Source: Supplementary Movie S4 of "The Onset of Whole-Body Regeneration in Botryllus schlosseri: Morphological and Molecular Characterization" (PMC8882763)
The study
The authors remove all adult individuals (zooids) and their buds from colonies of the tunicate Botryllus schlosseri by microsurgery, leaving the soft shared matrix (tunic) with its network of blood vessels, whose blind tips are called ampullae. They then study the early response to this injury.

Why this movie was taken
Whole operated colonies were filmed at 18°C in filtered seawater with a camera and macro objective; this is a digitally magnified area. Photographs were taken every 5 min for up to 8 days; the label reads "0 to 8 days after injury". The interval between the frames shown is not stated. Single panel, no fluorescent marker, no scale bar. White circles were added by the authors to mark places they followed.

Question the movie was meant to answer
What happens over time in the circled places and in the tissue around them after the surgery?

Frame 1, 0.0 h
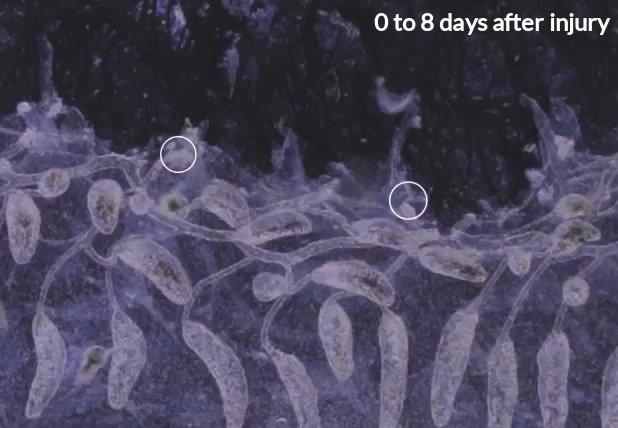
The movie follows what remains of a *Botryllus* colony after surgery: a clear tunic threaded by a shared vascular network. Thin tubes of epithelium branch off a main vessel running along the cut and end in blind, sausage-shaped ampullae pointing away from it. In an intact colony, zooid hearts and rhythmic ampullar contractions move hemocytes through this circuit, and new zooids arise from buds on existing ones. With zooids and buds removed, the hearts are gone, so any circulation must rely on contraction of the vessels and ampullae. The experiment asks whether the remnant can build a whole body, and from what material.

The system is now freshly wounded. The zooids' former place is an empty, dark area bordered by ragged strands, probably torn tunic and bits of zooid or vessel. The vasculature beside it still looks largely intact: ampullae are swollen and granular, probably packed with hemocytes, and several hold dark clusters that are likely pigment cells. Both circles enclose small pale lumps at the torn margin. These could be severed vessel stubs, hemocyte clots or leftover zooid tissue; a still frame cannot separate these. That matters because regeneration might start from blood-borne cells or from fragments outside the vessels. No regenerating body is recognizable yet.

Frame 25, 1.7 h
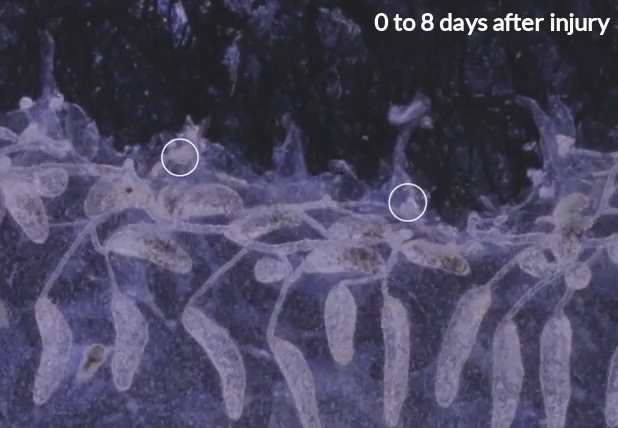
The vascular network is pulling in toward the wound, and it does so through the tunic rather than with it. The curved vessels along the cut draw taut, the stalks straighten, and the outer ampullae shift steadily toward the margin, while a small dark body embedded in the tunic between two of them stays in place. Ampullae nearest the cut swing round and crowd against the main vessel, some becoming plumper.

The gradual, one-way shift suggests sustained tension in the vessel walls. *Botryllus* vascular epithelium is known to be contractile, so its cells are probably shortening the network after losing blood pressure and their connections to the zooids; elastic recoil from the cut could contribute. The plumper ampullae may be taking up displaced hemocytes, though reorientation could also change their outline. With photographs every 5 min, beating and blood flow cannot be judged.

The circled lumps hardly move or grow, so they show no sign yet of regeneration.

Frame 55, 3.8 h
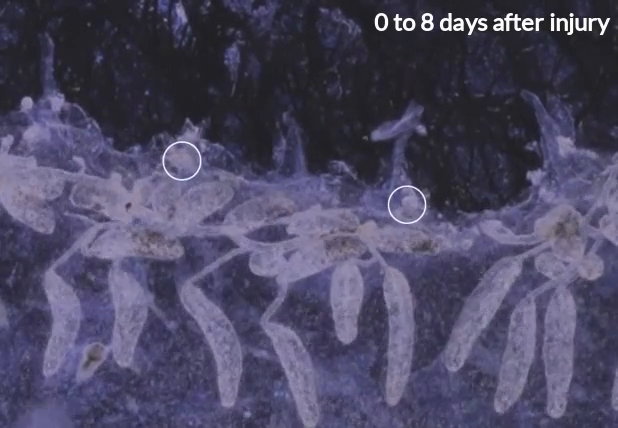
The vascular remnant is still contracting, and the shortening is now clearest in the ampullar stalks. Ampullae below the cut move closer to the main vessel while mostly keeping their sausage length, and the dark body in the tunic again stays put. The stalk epithelium is therefore probably doing much of the shortening, while ampullae remain filled rather than emptying. The pull is not uniformly straight, correcting my earlier picture: one stalk bends more sharply where it joins its ampulla, as expected if tunic resists the ampulla's movement.

Along the wound, ampullae pack into an overlapping band that hides the vessels between them, and the pigmented one beside the second circle turns parallel to the cut. Crowding could bring hemocytes and vessel epithelium closer to the injury, but their migration is not resolved.

The lump in that circle changes from peaked to rounder without clear growth. Rounding could reflect a closing vessel stub, a compacting clot or surviving epithelium; it is not yet evidence of regeneration.

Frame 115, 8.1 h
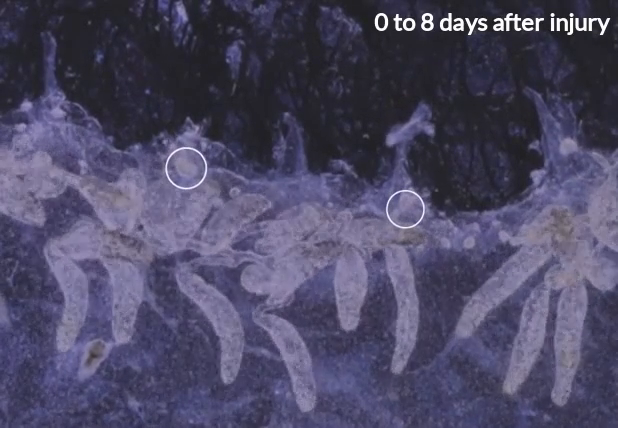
The vascular remnant keeps contracting, though not everywhere at the same pace, and is now drawing in to separate clusters. Ampullae at the two ends move fastest before about 5 h and then slow, while the central ones keep coming in evenly; all shift relative to the stationary body in the tunic. The stalk of one central ampulla shortens into a wider, wrinkled tube, which fits active shortening with the wall piling up rather than being stretched. Some outer ampullae have also become a little shorter, so the stalks are no longer doing all the work.

Beside the second circle, an ampulla or vessel withdraws toward the cluster at the end of the wound, leaving small round bodies in the emptied margin. These, and a similar one that appears below the first circle, could be pinched-off vessel pieces or cell clumps. Under the first circle, ampullae press together until their borders blur; overlap could explain this without fusion.

The first circled lump is still present as a pale, rounded patch, while the second grows fainter. Neither shows clear growth or body structure, so this still looks like vascular remodelling before any visible regeneration.

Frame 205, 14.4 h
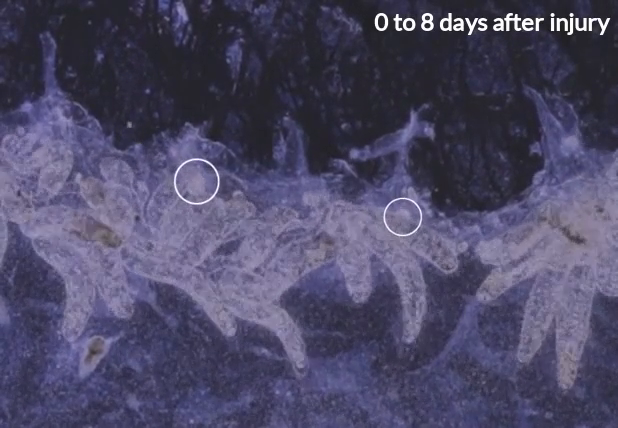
The vascular remnant moves from stalk shortening to shortening of the ampullae themselves. The narrow, bent stalks of the two central ampullae widen into broad bases by about 10–12 h, and the free ends then shorten, some tapering, as the clusters thicken. Contractile vascular epithelium is probably packing itself and its hemocytes into these hubs. Wall fusion is possible, but overlap hides the lumens. Near the large cluster, a retreating ampulla draws out a faint tapered strand that was already visible in the tunic, suggesting its tip had been anchored there.

Movement is not all inward: beside the second circle, a pigmented ampulla swings or extends along the cut, into the margin that had emptied earlier.

Pigment in both end clusters condenses from speckled patches into compact masses, probably cells crowding together in narrowing lumens, although clotting or degeneration is possible.

The first circled lump becomes somewhat broader and rounder as it shifts inward. The second stays small but rounds into a pale knob, and from about 12 h it draws away from the tunic strand, where a small bright tag remains. It is therefore separating from the torn tunic rather than belonging to it. Neither has a recognizable bud wall or organ, so regeneration is still not demonstrated.

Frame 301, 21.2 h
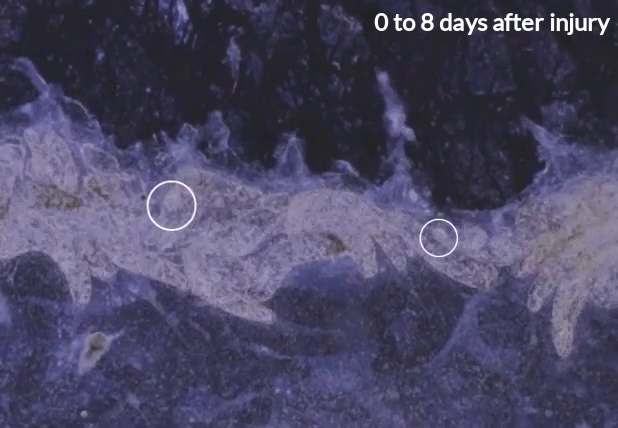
The separate vascular clusters are now joining into one nearly continuous mass as their ampullae are drawn in. The two central ampullae shrink into a single wedge-shaped outline, and the long one below the second circle becomes a short stub, leaving its former tunic space empty. The ampulla beside it extends along the wound and closes the gap to the large cluster, so directed elongation or pulling accompanies the retraction. From about 19 h, one central part swells into a smooth dome, probably vessel or ampulla inflated by displaced hemocytes; nothing marks it as a bud.

Both circled lumps travel steadily: the first inward, drifting one way along the wound and then back, the second toward the large cluster, as a smooth pale knob that leaves the stationary tunic strand behind. This makes loose tunic debris less likely. The shortening vessels may carry them, or they may be migrating: in this species, bud tissue overlooked at surgery moves through the tunic and joins the vessels within about a day (PMC8675491). Neither lump shows body structure yet.

Pigment condenses beneath the dome but becomes more diffuse in the large cluster, so the compaction there was not lasting.

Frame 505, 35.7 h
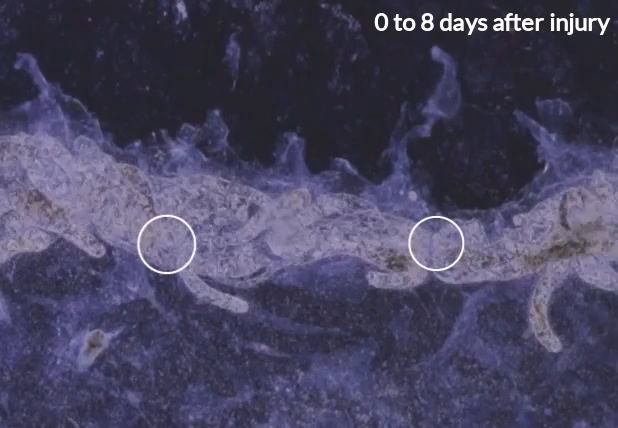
The vascular remnant now reorganizes more than it shrinks, drawing its clusters into a continuous band along the wound. The bulky end cluster flattens, and its pigment stretches into a streak running along the cut. From the other side, a pigmented ampulla moves up beside the second circle, and by about 33 h the two groups meet there. Contractile epithelium is probably sliding and reorienting vessels while hemocytes are redistributed; whether the lumens join is not resolved. Retraction is no longer uniform: one slender ampulla below the first circle and another below the end cluster persist, bending rather than disappearing.

The central dome flattens by about 28 h, which favours temporary vascular swelling over a bud.

The second circled body looks larger and rounder around 23–26 h, then lobed and crossed by a boundary as neighbours press in. This could be growth, a swollen vessel end or folding. The first moves deeper into the band and loses its clear outline. Neither shows a bud wall or organs.

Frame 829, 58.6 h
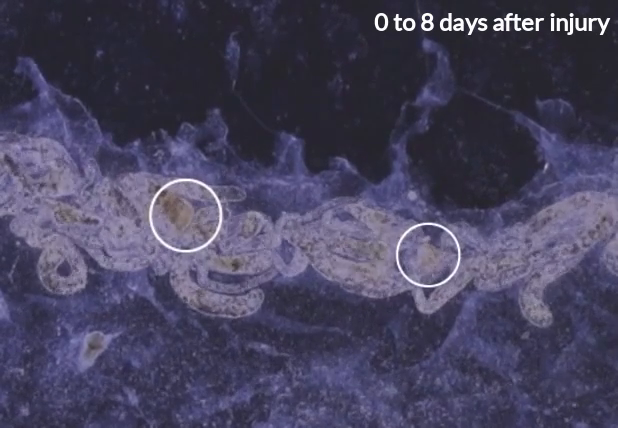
The vascular remnant now loosens from a blurred band into distinct, folded tubes, and tawny pigment appears in both circled bodies at almost the same time. Earlier apparent merging was therefore at least partly overlap. Contraction gives way to two-way remodelling: the slender ampulla below the end cluster draws in almost completely by about 47 h and pushes out a tip again by 55 h, while at the opposite end another emerges from about 40 h and coils into a ring by 51 h. Its epithelium is probably lengthening or refilling while tunic limits straight growth. The end cluster's pigment streak breaks up, consistent with hemocytes redistributing.

In the first circle, a faint patch at 43 h becomes a dense body by 46–48 h, moves toward the wound and gains a rounded edge with darker pigment along one side. In the second, a smaller patch forms by about 46 h beneath a pale knob facing the wound, and hardly moves. The shared timing could mean that both reached the same stage or both took in pigmented hemocytes.

Both are now bud candidates. Related botryllids form new bodies from cells inside vessels, but in one large *B. schlosseri* study isolated vessels formed none, and new zooids traced back to leftover bud tissue that had joined the vessels (PMC8675491). Compacted hemocytes remain possible: no chambers, organs or heartbeat are resolved. Continuity with the first lump is uncertain; the second's pale knob can be followed with fewer gaps.

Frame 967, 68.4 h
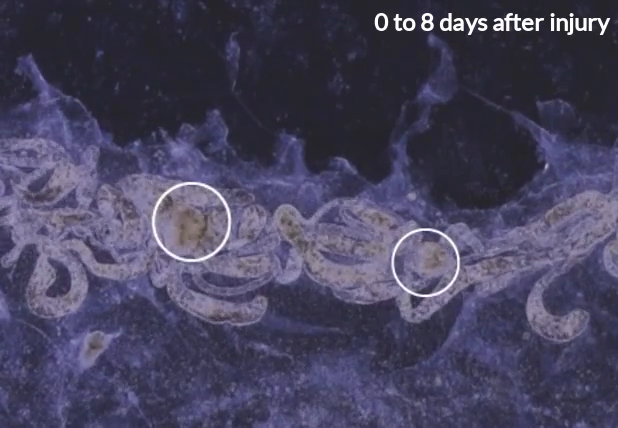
The vascular remnant now grows back out into the tunic more than it packs inward. The ring-shaped ampulla enlarges steadily and opens into a broad hook, reaching farther from the wound while the dark body in the tunic stays put. The ampulla beyond the second circle, whose tip had only just re-emerged, lengthens and curls into a hook, fastest before about 63 h. Both keep their thickness, so their epithelium is probably lengthening or refilling with hemocytes rather than being thinly stretched; curling suggests that tunic resists the tips. Regression followed by re-extension is the usual response of *B. schlosseri* vessels to this surgery (PMC8675491). Gaps open between neighbouring tubes, further evidence that crowding was not wholesale fusion.

The first circled body broadens and drifts slightly deeper, but its smooth edge gives way to a lobed outline, and its darkest pigment shifts to the opposite side by 67–68 h. It could be folding, rotating or being infiltrated by pigmented hemocytes; this weakens the simple round-bud reading without excluding it. The second body rounds up by about 63 h as its pale knob is taken into a smooth dome, and becomes denser by 68 h. Neither shows resolved chambers or organs.

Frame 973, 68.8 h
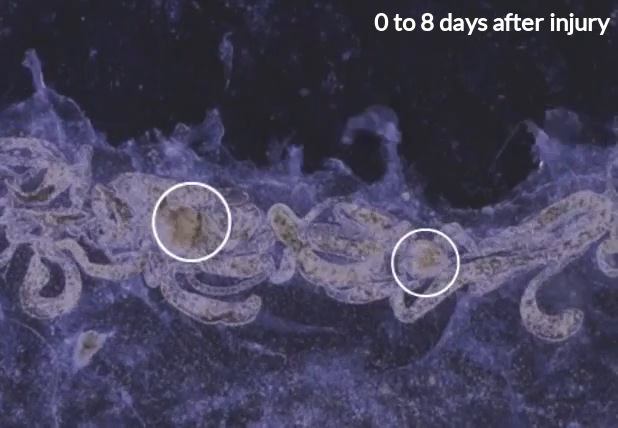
The living vasculature barely changes in this short interval, while the torn tunic at the wound edge flops over abruptly. Above the second circle, the tall strand collapses into a hook and the fine thread across the gap swings down, both within about 20 minutes. This is far faster than the hours-long vessel remodelling, so it is probably passive movement, perhaps from a water change or handling. The limp folding favours torn tunic over filled vessels, narrowing my first reading of these strands.

The vessels, the hooked ampullae and the dark tunic body all shift by the same small distance, so the whole colony was displaced and the bodies' offset within their circles is not migration. The hooked ampullae keep their form, showing no resolved growth. Pigment in the vessel beside the second circle changes from a patch to a more spread pattern, probably hemocytes moving in the lumen. That circled body looks rounder with a pale rim, but a change this sudden could reflect tilt or focus and is not evidence of bud maturation.

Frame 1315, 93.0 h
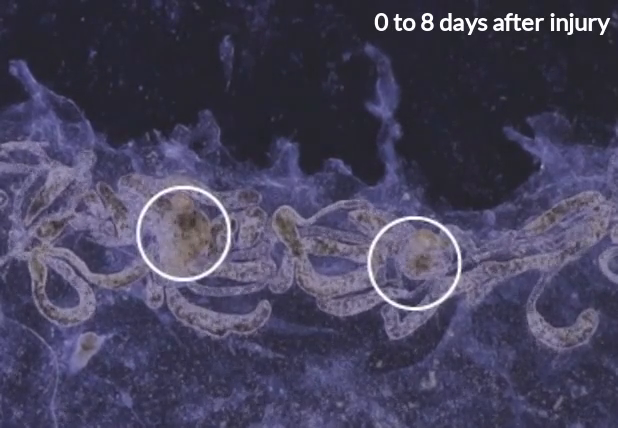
The vascular remnant is now respacing its tubes while both circled bodies become larger. Ampullae slim down, gaps widen in the large end cluster, and pigment gathers into streaks inside spindle-shaped lumens, probably as fluid leaves and walls close around the remaining hemocytes. The large hooked ampulla closes into a teardrop loop mostly by 81 h, while the distant hook thins and opens. These shapes fit lengthening or fluid redistribution better than further inward packing.

The first body lengthens across the band. Its pigment shifts repeatedly, and a small pale knob protrudes toward the wound from about 90 h, suggesting lobing or internal movement. The second enlarges unevenly into a rounded body with a pale border and, by 93 h, pigment on the side away from the wound, strengthening its case as a bud. Swollen vessels packed with hemocytes remain possible; no chambers, heart or siphons are resolved.

The authors' circles follow the bodies and widen smoothly with time, so their size is no measure of growth. The collapsed tunic strand is upright again by 69.0 h, confirming that its folding was reversible and supporting passive movement.

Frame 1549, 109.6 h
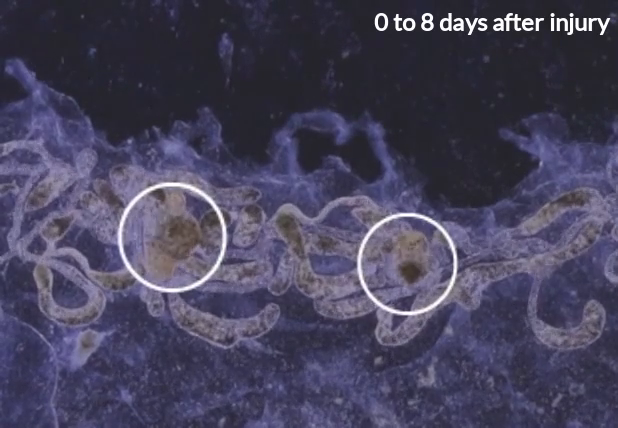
The vascular network has largely settled, and visible change now centres on the two circled bodies. In the second, scattered pigment gathers into one dense patch on the side away from the wound by about 101 h and stays there, leaving a paler lobe toward the wound. This lasting polarity is more organised than the earlier shifting pigment and strengthens the case for a bud. Pigment cells may be settling on one side, or a dense internal tissue such as gut may be forming; chambers and heartbeat remain unresolved.

The first body changes more gradually into a pale knob near the wound, a rounded brown middle and a pale lower lobe. This could mean folding into compartments, though overlapping vessels could mimic it.

Nearby, pigment collects in rounded ampullar tips, while the tube arching toward the second body becomes paler and more sinuous. Hemocytes are probably being redistributed through vessels that still change shape locally. The tunic strand folds over again before 95.8 h and then stays put, consistent with passive movement.

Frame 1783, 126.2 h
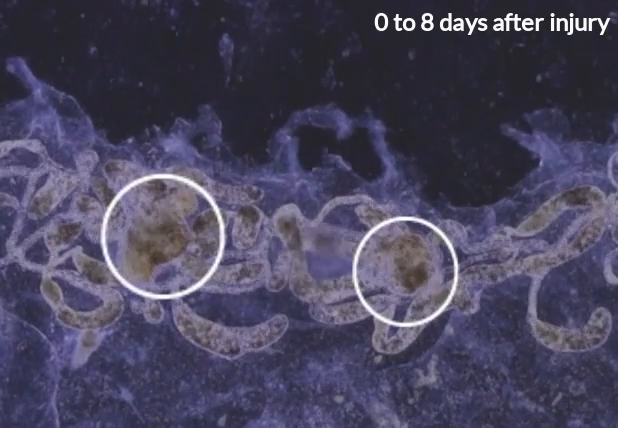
Both circled bodies are now growing, while most of the surrounding vascular network only adjusts. The first's brown middle broadens steadily away from the neighbouring ampulla and spreads into the formerly pale deep lobe, while the pale knob toward the wound persists and rounds out. The second's pigmented area also increases by roughly half, at least as much in proportion. Sustained enlargement with lasting lobes favours developing buds over shifting blood alone, probably with growing tissue and accumulating pigmented hemocytes. Fluid swelling could still contribute, and no heart, gut or siphon can be identified.

In the second body, the dense patch away from the wound loosens at about 115–117 h, re-forms in the same place by about 119 h and is still there at the end, opposite a paler, granular lobe and inside a pale border. Its pigment cells are therefore mobile, but the polarity of the body outlasts their movement. Whether a gut or another rudiment lies there is a guess.

The teardrop ampulla flattens and bulges near its stalk, consistent with local hemocyte redistribution. The blurred patch over the vessels between the bodies is probably something passing above them, not vessel loss.

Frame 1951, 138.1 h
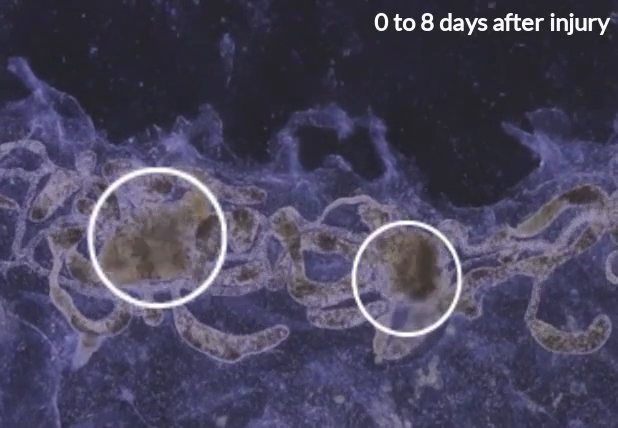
The first circled body keeps growing and is becoming the dominant structure in this part of the vascular band. It broadens steadily, most clearly after about 132 h, filling the tunic gap beneath it until its lower edge flattens against the neighbouring vessel. The pale knob toward the wound persists, later stretching toward the main mass, while brown pigment spreads into irregular patches. Lasting expansion against neighbouring tissue fits a growing bud, perhaps with an inflating internal cavity, better than shifting blood alone. A swollen, hemocyte-filled vessel is still possible, since no heart, gut or siphon is resolved.

The second body is smaller but its pigmented area grows in similar proportion, and its pigment forms a dense band on the side away from the first body. From about 124 h, the vessel beside its deep edge begins to darken and clear from one photograph to the next, more strongly than most other vessels. Pigmented blood is probably moving in and out there. Vascular epithelium contracts with a period near 90 s (PMC9720745), and leftover buds start a heartbeat at about 3–6 days (PMC8675491), so either could drive it; photographs minutes apart cannot tell.

The blur drifts onto this body from about 130 h, limiting its outline, while the vessels it had covered reappear intact, supporting something passing above. The teardrop ampulla opens into a hook and its stalk bulge evens out.

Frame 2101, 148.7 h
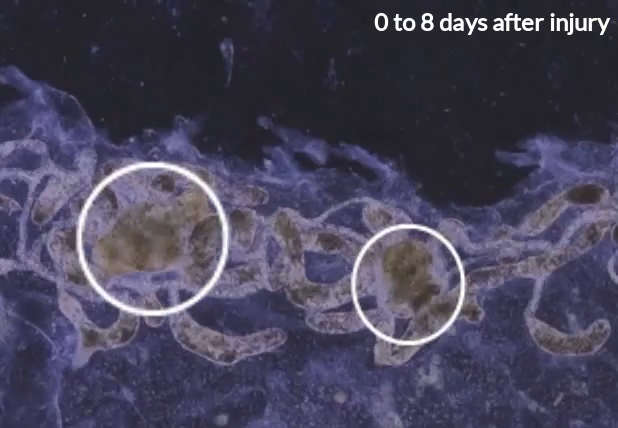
The first circled body now reaches a plateau while the second keeps filling out. In the first, the brown mass stops spreading and its deep edge pulls back a little from the vessel beneath by about 143 h, but its pigmented area changes little overall. Paler material lies around its wound side, a granular, darker lobe separates more clearly beside it, and the pale knob persists. This could be a bud with dense inner tissue inside a clearer wall or cavity; hemocytes packing together within a swollen vessel could look similar.

In the second, the dense side band breaks up by about 142 h, again indicating mobile pigment. The brown material briefly narrows inside a wider pale margin after 145 h, yet its pigmented area is still about a quarter larger by the end. The vessel at its deep edge continues to darken in one photograph and clear in the next, so the dark extension there is a passage that repeatedly fills and empties rather than a fixed part of the body. No heart, gut or siphon is resolved.

Most ampullae hold their form. The tunic arch collapses between 148.3 and 148.7 h without any vessel movement, consistent with passive folding.

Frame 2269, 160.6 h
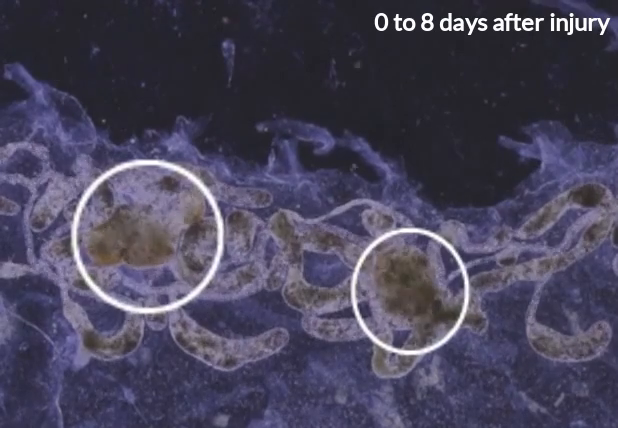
The two circled bodies are changing differently: the first reshapes inside a nearly stable outline, while the second fills out. In the first, pigmented material draws into a compact mass by about 152 h, becomes very dark on one side near 153–155 h, then spreads and pales again, so hemocytes are probably still being repacked. Two features last. Pale tissue keeps the knob apart from the main mass, and that mass settles into two lobes divided by a notch, with a distinctly pigmented rim along the deep edge of one lobe. This fits folding or partitioning in a bud, but two adjoining swollen vessels could look the same.

The second body's pigmented area grows by roughly another third. The dark extension toward the neighbouring vessel switches between dark and clear from photograph to photograph, and the body's interior tends to pale when the extension darkens. This opposite behaviour is best explained by pigmented blood shuttling between them through an open lumen; simple overlap would not produce it. The body is therefore probably connected to the circulation, though what pumps the blood is not visible.

Neither body shows a heart, gut or siphon. The ampullae mostly hold their shape, so large-scale vascular remodelling remains quiet.

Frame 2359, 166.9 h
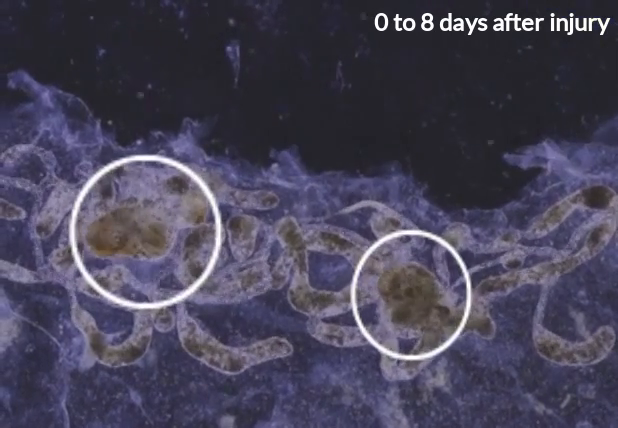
The first circled body draws its pigmented contents into a compact core, leaving a wider pale surround, while the second holds steady. In the first, the brown mass pulls away from the vessel beneath it, mainly after about 163 h, and becomes a smooth-edged oval. The notch between its lobes softens, so I gave that partition too much weight, but pale material still separates the mass from the rounded knob. Dense inner tissue within a clearer wall or cavity would fit a bud; hemocytes packing inside a swollen vessel would also fit.

The second body keeps its pigmented area, and its deep-side connection goes on filling and clearing between photographs. It looks smaller and lumpier only when the colony is displaced at the end, so this is probably tilt or focus rather than loss of contents. The ampulla tip beside its deep edge pales by about 163 h, probably as hemocytes leave, though their destination is not visible.

Neither body shows a heart, gut or siphon. The remaining tunic strand folds down abruptly between 166.4 and 166.7 h as the colony begins to shift, another passive event.

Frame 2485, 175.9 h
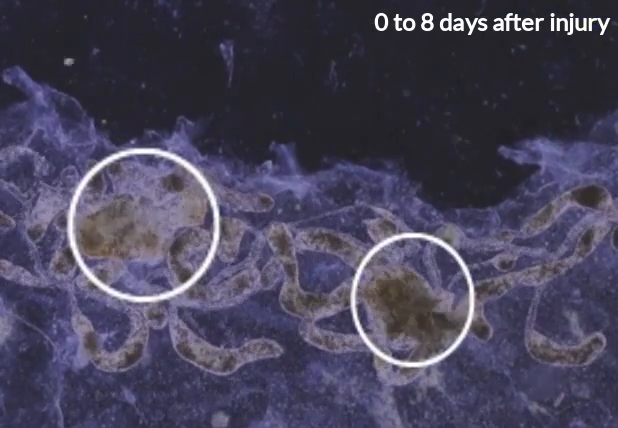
The first circled body pales and loosens while the second keeps its pigment, so the two are no longer changing together. In the first, the brown oval lightens gradually from about 169 h, losing its smooth edge as lighter material extends toward the wound and the neighbouring ampulla. By 175.9 h the knob is broader and paler, and the band between it and the main mass is less distinct. I therefore gave the compact core too much weight as possible inner tissue: pigmented cells that disperse within hours, perhaps with fluid swelling, explain it better. A growing bud containing mobile cells is still possible.

The second body's pigmented area hardly changes. Its lumpy core becomes more ragged after about 170 h, with dark material reaching toward the adjoining vessel in some photographs and not in others. This is the same rapid exchange through the deep-side connection as before, rather than a slow dispersal matching that of the first body.

Most ampullae keep their form, so this remains local redistribution rather than another network-wide contraction. No heart, gut or siphon is resolved, and a regenerated zooid is still not demonstrated.

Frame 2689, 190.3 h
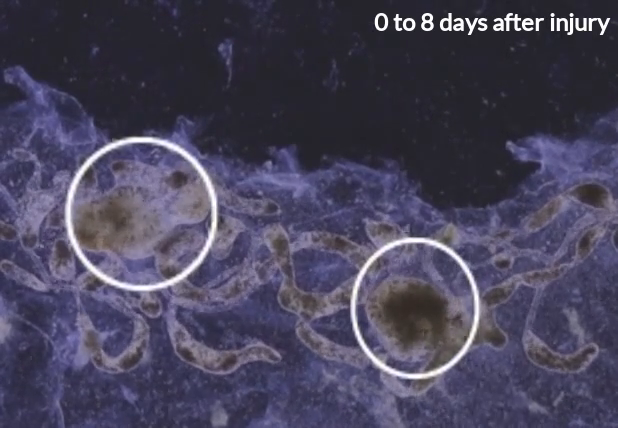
The circled bodies now fill out in different ways: the first pales further as its outline bulges, and the second becomes a dark, rounded sac. In the second, contents gather into a dense central core from about 180 h, and by 187.9–190.3 h a broad, pale, speckled border surrounds it within an oval outline. From about 182.5 h its deep-side vessel also stays clearer on average, though still flickering between photographs, so pigmented hemocytes have probably shifted from the connection into the body. The whole body widens, suggesting that fluid inflates it too. A bud with inner tissue inside an outer wall would look like this, but so would a swollen vessel packed with hemocytes, and earlier patterns changed within hours.

The first body's rusty patches fade into a more even brown, and its pigmented area falls by about a quarter. Its deep edge bulges into the tunic gap, and a notch sets off the wound-side lobe. The paling therefore reflects loss or thinning of pigment rather than shrinkage of the body.

The surrounding ampullae change little, apart from a slimmer tube beside the second body and a small tip extending from its far side. Near day 8 no heart, gut or siphon is resolved: these are persistent bud candidates, not demonstrated zooids.

